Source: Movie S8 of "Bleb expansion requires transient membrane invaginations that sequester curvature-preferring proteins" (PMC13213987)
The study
The authors film blebs, rounded outward bulges that form where the plasma membrane detaches from the actin cortex, in several cultured cell lines, and ask how membrane shape and membrane proteins are organised as blebs grow.

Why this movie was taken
It compares two membrane proteins in the same cell before and after bleb induction. Human melanoma M2 cells co-express GFP-Cav1 (green; Caveolin-1, an integral membrane protein of caveolae) and Scarlet-PD-L1 (magenta; another membrane protein, for comparison). Cells were kept without serum for 10 to 16 h, then an equal volume of medium with 20% serum was added during live imaging to induce blebs. Single merged panel showing part of a cell edge, by fluorescence live imaging (probably laser-scanning confocal). The printed clock runs from -30 to 120 s over 31 frames, about 5 s apart; time 0 is presumably serum addition, but this is not stated. Scale bar 5 µm.

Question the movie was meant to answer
Where are Cav1 and PD-L1 at the cell edge before and after serum stimulation, and do their distributions differ?

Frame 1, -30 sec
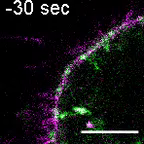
The plasma membrane of this melanoma cell is held against a contractile actomyosin cortex, and before stimulation it is quiescent: the edge runs as a smooth arc with no bleb. M2 cells lack filamin A, which is known to weaken cortical support and make them prone to blebbing. In other work, serum factors such as LPA activate Rho and myosin, raising internal pressure until membrane detaches and bulges outward. A growing bleb needs extra surface, and caveolae, small Cav1-lined invaginations, are one candidate reservoir. PD-L1, a single-pass transmembrane protein, shows how another membrane protein behaves in the same membrane.

The two proteins already differ. Cav1 concentrates in discrete patches along the edge, probably caveolae or clusters of them too small to resolve, whereas PD-L1 lines the edge more continuously, including between those patches. PD-L1 also extends into faint, thin processes outside the cell, probably filopodia or retraction fibres, where Cav1 is scarce. Inward from the edge, Cav1 marks strands and a bright elongated body, some appearing to reach the surface; these could be membrane invaginations or Cav1-bearing endosomes, which one optical section cannot separate. The test is whether either pattern changes as blebs form.

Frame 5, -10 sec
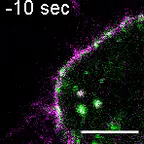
The cell stays quiescent at its surface: the membrane remains attached to the cortex, with only slight changes in contour and no bleb. Several Cav1 patches along the edge persist for 15 to 20 s at nearly the same sites, as expected of caveolae, which in other work are largely immobile at the plasma membrane. PD-L1 still fills the edge between them and the outer processes, which themselves shift or fade.

Traffic inside the cell is much faster. The elongated Cav1 body and its strands are gone within 5 s, and round Cav1 puncta then change places from frame to frame. This weakens the earlier idea of stable invaginations and favours mobile endosomes or tubular carriers, probably motor-driven, although structures leaving the optical section would also vanish. Some puncta carry both proteins, while others are mostly Cav1 or rich in PD-L1, so the two probably share some compartments but not all. This turnover precedes blebbing and is the baseline for judging later changes.

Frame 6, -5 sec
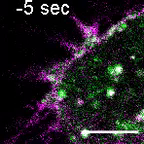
The cell has not blebbed: its new projections taper to points, whereas a bleb would be a smooth, rounded bulge. Within 5 s the smooth edge gives way to a broader, ragged one with several PD-L1-rich spikes, probably filopodia or retraction fibres. Edge, outer processes and internal puncta all change together, and hazy PD-L1 signal appears inside the margin. That fits a shift of the optical section toward the spread, adherent base better than new protrusive growth, perhaps because adding medium disturbed the dish; a real contour change cannot be excluded.

The new view extends the contrast between the proteins. PD-L1 runs out along the spikes, while Cav1 stays mainly along the cell body and at spike bases, with little in the thin distal parts. Cav1 patches can no longer be matched to their earlier sites, so this interval says nothing about their stability, and the replaced puncta are not evidence of faster traffic.

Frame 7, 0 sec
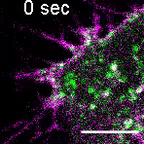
The cell is still not blebbing as the clock reaches zero, presumably the moment of serum addition. Its outer processes remain thin, straight and tapered, some branched, and no smooth bulge has left the edge. PD-L1 now traces several of them farther out; one on the upper side reaches roughly 1.5 µm beyond its earlier visible end, faster than filopodia usually grow. PD-L1 also appears as diffuse speckle across much of the cell interior, as expected if the optical section now grazes the flat basal membrane. Together these strengthen the idea of a continuing focal shift toward the adherent base, rather than a response to serum.

Cav1 still stays mostly at the cell margin and the roots of the processes. Just behind the edge, a Cav1-rich cluster with little PD-L1 has come into view, alongside more small internal puncta. These could be basal caveolar clusters or endosomes, so their appearance does not show Cav1 recruitment.

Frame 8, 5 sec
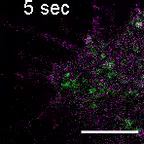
The cell still shows no bleb five seconds after clock zero, and the fading of both proteins at its edge is not evidence that they leave the membrane. Cav1 and PD-L1 dim together across edge, processes and interior, far too fast and uniformly for endocytosis or degradation. The PD-L1-bearing processes remain faintly at their earlier sites, so they have not retracted. The optical section has probably moved further, to or slightly past the adherent base: PD-L1 now forms an even speckle reaching almost to the margin, without a bright rim, as a membrane seen face-on would.

The Cav1-rich cluster just behind the edge stays in place, though its bright spots rearrange, while several brighter internal puncta, including ones carrying both proteins, fade or vanish. This favours a cluster near the basal membrane, perhaps caveolae, with the lost puncta probably endosomes higher in the cytoplasm. Edge enrichment of either protein cannot be judged here.

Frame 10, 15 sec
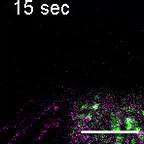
The cell has most likely neither retracted nor blebbed. Both proteins dim further by 10 s, and then its upper part, processes included, goes dark within 5 s. Real retraction would mean the margin withdrawing about 6 µm in that time, yet the signal ends in a gradual, nearly straight fade across cell and background instead of a contracted edge. The focus probably passed below the adherent base and was being restored while the frame was scanned line by line.

Where signal returns, the cell is largely where it was. One Cav1 cluster deeper in the cell stays at the same site from 5 to 15 s and now appears much brighter, so its brightening probably reflects refocusing, not recruitment of Cav1. The contrast also holds: PD-L1 marks several thin processes outside the lower flank, where Cav1 is barely detectable, while Cav1 clusters lie in the cell body, some with PD-L1. The upper edge's response to serum cannot be judged here.

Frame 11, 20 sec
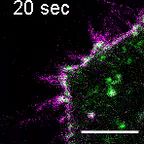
The cell has not blebbed 20 s after clock zero, but its outline has changed. Its whole margin is back within 5 s, with PD-L1-bearing processes still extending from it, which supports loss of focus as the reason for the earlier darkness. Much of the upper and lower flanks now lies about 0.7 to 1.1 µm inside its position at -10 s, while the corner between them lies about where the edge did. Serum-driven contraction between adhesive sites could draw the membrane in like this. However, the outer processes and their roots are also displaced, by about 0.9 µm since 0 s, so movement of the dish or a cut at another height is as likely, and contraction is not established.

PD-L1 again forms a narrow rim and its interior speckle is largely gone, so the optical section probably cuts the membrane side-on, above the adherent base. Cav1 sits in patches along the cell body, several at the roots of processes where PD-L1 is also strong, while PD-L1 continues alone into the distal parts. The margin runs straight or curves inward between these roots, as expected of membrane under cortical tension; a bleb would bulge outward.

Inside, Cav1-rich puncta, some also carrying PD-L1, are probably endosomes; the changed focus prevents tracking them from 15 s.

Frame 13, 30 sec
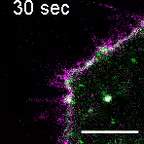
The cell still has no clear bleb. Its margin draws inward by about half a micrometre in 10 s and straightens between the process roots, while PD-L1 in several outer processes fades or becomes fragmented. Early serum-driven cortical contraction could do this, but so could an optical section rising through a sloping cell side, so retraction is not established. At one corner, PD-L1 outlines a faint loop about 1 µm wide outside the margin, with little Cav1. The forked processes seen there earlier make folded or crossing processes more likely than a small bleb.

Cav1 patches on the upper flank and at a lower process root move inward with the margin, so Cav1 has not visibly left the cell edge. PD-L1 still extends beyond it.

Inside, the Cav1 cluster rearranges and is replaced by one bright punctum carrying both proteins. Endosome movement or fusion is possible, but its origin cannot be traced.

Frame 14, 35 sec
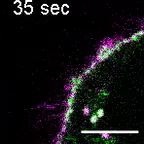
The cell margin loses its scallops and becomes a smoother, thinner, outwardly curved arc, but no clear bleb has formed. The upper flank draws in by about 0.2 to 0.6 µm and the corner by nearly 1 µm, while the lowest part of the lower flank moves outward by about 0.5 µm. Rising cortical tension or pressure could round the edge this way. So could an optical section continuing upward, away from the adhesive roots, which the further fading of the outer processes favours.

The PD-L1 loop at the corner shrinks to a small remnant within 5 s. Blebs usually retract over 1 to 2 min (PMC4632591), so this supports processes over a bleb.

Cav1 now lines much of the body margin alongside PD-L1, still in patches. On the upper flank, PD-L1 forms a compact cap about 2 µm wide outside a Cav1-rich patch. It was already PD-L1-rich at 30 s, so a process root is likely, though an early bleb is possible.

Inside, the single bright punctum gives way to a close pair carrying both proteins, with more PD-L1-rich puncta nearby; splitting cannot be told from new endosomes entering the section.

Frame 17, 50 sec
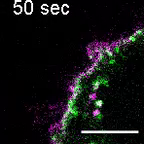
The cell may be starting its first blebs, at two places. The PD-L1 cap on the upper flank widens into a blunt bulge, reaching about 1 µm farther along the edge, mostly between 45 and 50 s. This makes the process root favoured at 35 s less likely. Serum-driven contraction could be pushing detached membrane outward, but PD-L1 fills the bulge instead of tracing a clear rim, so a ruffle or obliquely cut fold remains possible. On the lower flank, PD-L1 also bows outward by up to about 0.9 µm, just outside a line of membrane rich in both proteins, as a shallow detachment there would look.

Cav1 does not fill the upper bulge as PD-L1 does. It stays mostly at the base and in patches just inside the margin, with one small spot of both proteins at the bulge's side. On the lower flank it mostly keeps to the inner line, though one spot of both proteins lies farther out. Mobile PD-L1 may enter expanding membrane while caveolae stay tethered near the cortex; dispersed Cav1 too dim to detect is an alternative.

Inside, one punctum carrying both proteins probably persists, drifting under 1 µm, while its neighbours turn over, so the earlier pair need not have split from one.

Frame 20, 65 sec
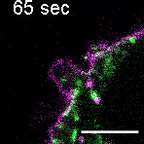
The cell now forms an unmistakable bleb from the corner, a stretch of margin that was smooth at 50 s. The bulge advances about 2 µm by 55 s, adds roughly 0.5 µm by 60 s and then nearly stops, as expected when pressure drives detached membrane out and then eases. PD-L1 first fills it diffusely, then outlines a rounded, hollow rim. The cap on the upper flank barely grows. The lower flank holds a shallow bulge about 1 µm deep, edged by PD-L1, while the straight Cav1 line behind it breaks into scattered puncta by 65 s.

PD-L1 enters the bleb membrane while Cav1 stays mostly along the former margin at its base, where PD-L1 is also present at 55 to 60 s. Both are membrane proteins, so a line there needs membrane. An attached margin overlapping the bleb in depth is one explanation. Another is plasma membrane left or folded inward across the base: in this study's Ba/F3 cells a membrane dye shows such a base line, which breaks into spots within about 12 s. Here too the Cav1 line is interrupted by 65 s, and one small Cav1 spot appears within the bleb, so exclusion is not absolute.

A PD-L1-rich punctum, probably an endosome, moves about 1.5 µm toward the neck between 60 and 65 s; transport or cytoplasmic flow could carry it.

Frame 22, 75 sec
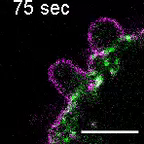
The cell pushes out a second bleb on the upper flank. This one grows from the PD-L1-rich cap's far side, so the cap may have been its precursor. It advances about 1.3 µm by 70 s and 1 µm more by 75 s, reaching roughly 3 µm across. As in the first bleb, PD-L1 fills it diffusely and then forms a hollow rim, probably as the bulge expands into the optical section.

The contrast is now repeated: PD-L1 outlines the whole new rim, while Cav1 stays mainly in patches along the base and at one shoulder, with little on the rim. This favours mobile PD-L1 spreading while Cav1 is retained at the base, either near the cortex or in membrane folded inward there. PD-L1 also marks part of that base, as such a fold would, although attached membrane overlapping at another depth would look the same.

The first bleb keeps its size, and its small Cav1 spot is gone by 70 s. PD-L1-rich signal remains just behind its neck, beside a brighter punctum carrying both proteins, so nothing is seen flowing on into that bleb.

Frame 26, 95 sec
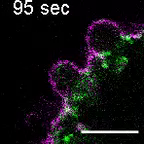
The cell now holds both blebs nearly still for 20 s: neither outline moves by more than about 0.3 µm. Expansion has therefore ended within the first 10 s or so of each bleb's growth, and a plateau follows. In other work, expansion stops after about 10 to 30 s, actin then reassembles under the bleb membrane and pulls it back over 1 to 2 min (PMC4632591), but actin is unlabelled here and no retraction has begun.

The plateau sharpens the comparison. PD-L1 still outlines both rims, while Cav1 remains at shoulders and bases, with only weak signal on the rims. Relative to PD-L1, Cav1 on the rims is about a third of its level along the edge before serum, much the same as in the thin outer processes then. One Cav1 patch at the upper bleb's shoulder stays put throughout. About 40 s after the first bleb emerged, a freely diffusing membrane protein would probably have spread into it, so this favours retention over a mere lag. In this study's HT1080 cells, bleached Cav1 at a bleb base regains only about a quarter of its signal in 33 s, which fits slow exchange. Cav1 becomes interrupted across the upper base, so a continuous barrier is unlikely.

Beside that shoulder, PD-L1 haze strengthens outside a Cav1-bearing margin by 90 to 95 s, possibly another bleb starting. Behind the first neck, the paired Cav1 and PD-L1 puncta give way to diffuse speckle between 85 and 90 s, by dispersal or by leaving the section.

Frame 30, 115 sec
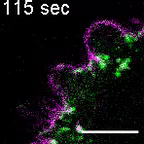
The cell still holds the upper bleb nearly fixed, while the first bleb may be starting to relax or retract. The first bleb keeps its outer reach, but its upper side sinks by about 0.4 µm between 95 and 115 s. Actin regrowing beneath the membrane could cause this, but so could a small focal change.

Cav1 still does not populate the rims; instead it builds up behind the upper bleb. Its shoulder patch persists, the base patches brighten and partly merge, and a deeper cluster nearly doubles in area, becoming curved and then beaded. PD-L1 is weak in that cluster. Membrane folded inward at the base and rich in caveolae could look like this, since Cav1 accumulates at such folds in this study's HT1080 cells; endosomes gathering or drifting into the section are an alternative. Behind the first neck, Cav1 does the opposite and fades steadily without appearing on that bleb, which argues against simple spillover, though it could have left the section.

PD-L1 beside the upper shoulder becomes a faint patch separated from the margin, so a third bleb there remains unproven. On the lower flank, PD-L1 broadens and the margin advances by up to 1 µm from about 105 s; its ragged outline fits a ruffle or an obliquely cut bulge.

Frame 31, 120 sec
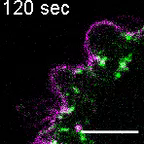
The cell ends the movie with both blebs still inflated. The first bleb's PD-L1 rim is clear again around the upper side, but that side stays flattened, about 0.4 µm lower than at 95 s, and the bleb's area is only about 5% smaller. Slow early retraction is therefore possible, but it is too small to separate from a change of focus. A few Cav1 puncta reappear behind its neck, although overall Cav1 there stays at less than half its level at 75 s.

PD-L1 traces the upper bleb as a thin, nearly continuous rim, while Cav1 stays in patches at its base and shoulder. The base patch becomes smaller and the deeper cluster lengthens without Cav1 spreading onto the rim. Beside the shoulder, PD-L1 forms a faint arc about 1.5 µm outside the margin, which makes another, partly out-of-focus bleb more likely.

Before serum, both proteins shared the main cell edge; on bleb membrane they separate, much as they already did on thin processes. Cav1 is probably held in caveolae, near the cortex or in membrane folded inward at the base, while PD-L1 moves outward, although neither tethering nor diffusion was measured in this one cell.

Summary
The cell begins with its plasma membrane held against the cortex. At -30 s Cav1 forms patches, probably caveolae, along a smooth edge that PD-L1 lines more continuously, extending into thin outer processes. From about -5 to 15 s, probable focal shifts hide the edge, so any earliest serum response is lost. By 20 to 35 s the margin is visible again, unblebbed but about 1 µm further in along much of its length, by contraction or by a displaced section. At 50 s a PD-L1-rich cap widens and the lower flank bows out slightly. A clear bleb then leaves the corner by 55 s, and a second rises from the cap by 70 to 75 s. Each expands within roughly 10 s and then nearly stops, as expected if serum-driven contraction raises pressure, membrane detaches and the pressure eases. PD-L1 outlines both rims while Cav1 remains mainly at bases and shoulders. Both blebs are still inflated at 120 s, the first slightly flattened. Cav1 builds up in clusters behind the second bleb but fades behind the first. Pressure, actin and tethering were not measured.

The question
Yes, the distributions differ, most clearly after blebbing. Before serum (-30 to -10 s), both proteins occupy the cell edge, Cav1 in patches and PD-L1 continuously and in outer processes. On blebs (65 to 120 s), PD-L1 follows the whole rim, whereas Cav1 stays largely at the base, shoulders and deeper clusters; relative to PD-L1, it is about a third as strong on the rims as on the earlier edge. The frames at 75 and 120 s show this best. The movie answers clearly where the proteins are in this cell, but only partly whether serum or blebbing changes them: it shows one cell, no control addition and shifting focus. It does not show why Cav1 stays behind.

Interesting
1. Cav1 persists behind detached membrane (75 s), with some PD-L1. Membrane proteins need membrane there: plasma membrane folded inward at the base, overlapping attached membrane, or internalised caveolae. Folding is favoured by the study's other movies, where a dye and electron microscopy show membrane tubes at bleb bases in Ba/F3 cells and Cav1 accumulates there in HT1080 cells. For this M2 cell the position is clear, the cause uncertain. Fast volumetric imaging with FBP17, cavin, a cortical actin marker and a membrane-impermeant surface dye could separate these.

2. Both blebs emerge near sites where PD-L1-rich processes or their roots stood at 30 s. Processes might supply membrane or mark weak cortical attachment. Confidence is low, because focus changed and two blebs could coincide by chance. Volumetric imaging of many cells, comparing bleb sites with randomised edge positions, would test this.

3. Cav1 is already scarce in thin processes before blebbing (-30 s), and its level relative to PD-L1 is much the same there as on bleb rims. Its exclusion may therefore not be specific to blebs; caveolae may simply not enter outward protrusions. Confidence is moderate, as dim Cav1 could be missed. Normalising Cav1 to a general membrane dye, and testing a non-caveolar Cav1 mutant, would help.

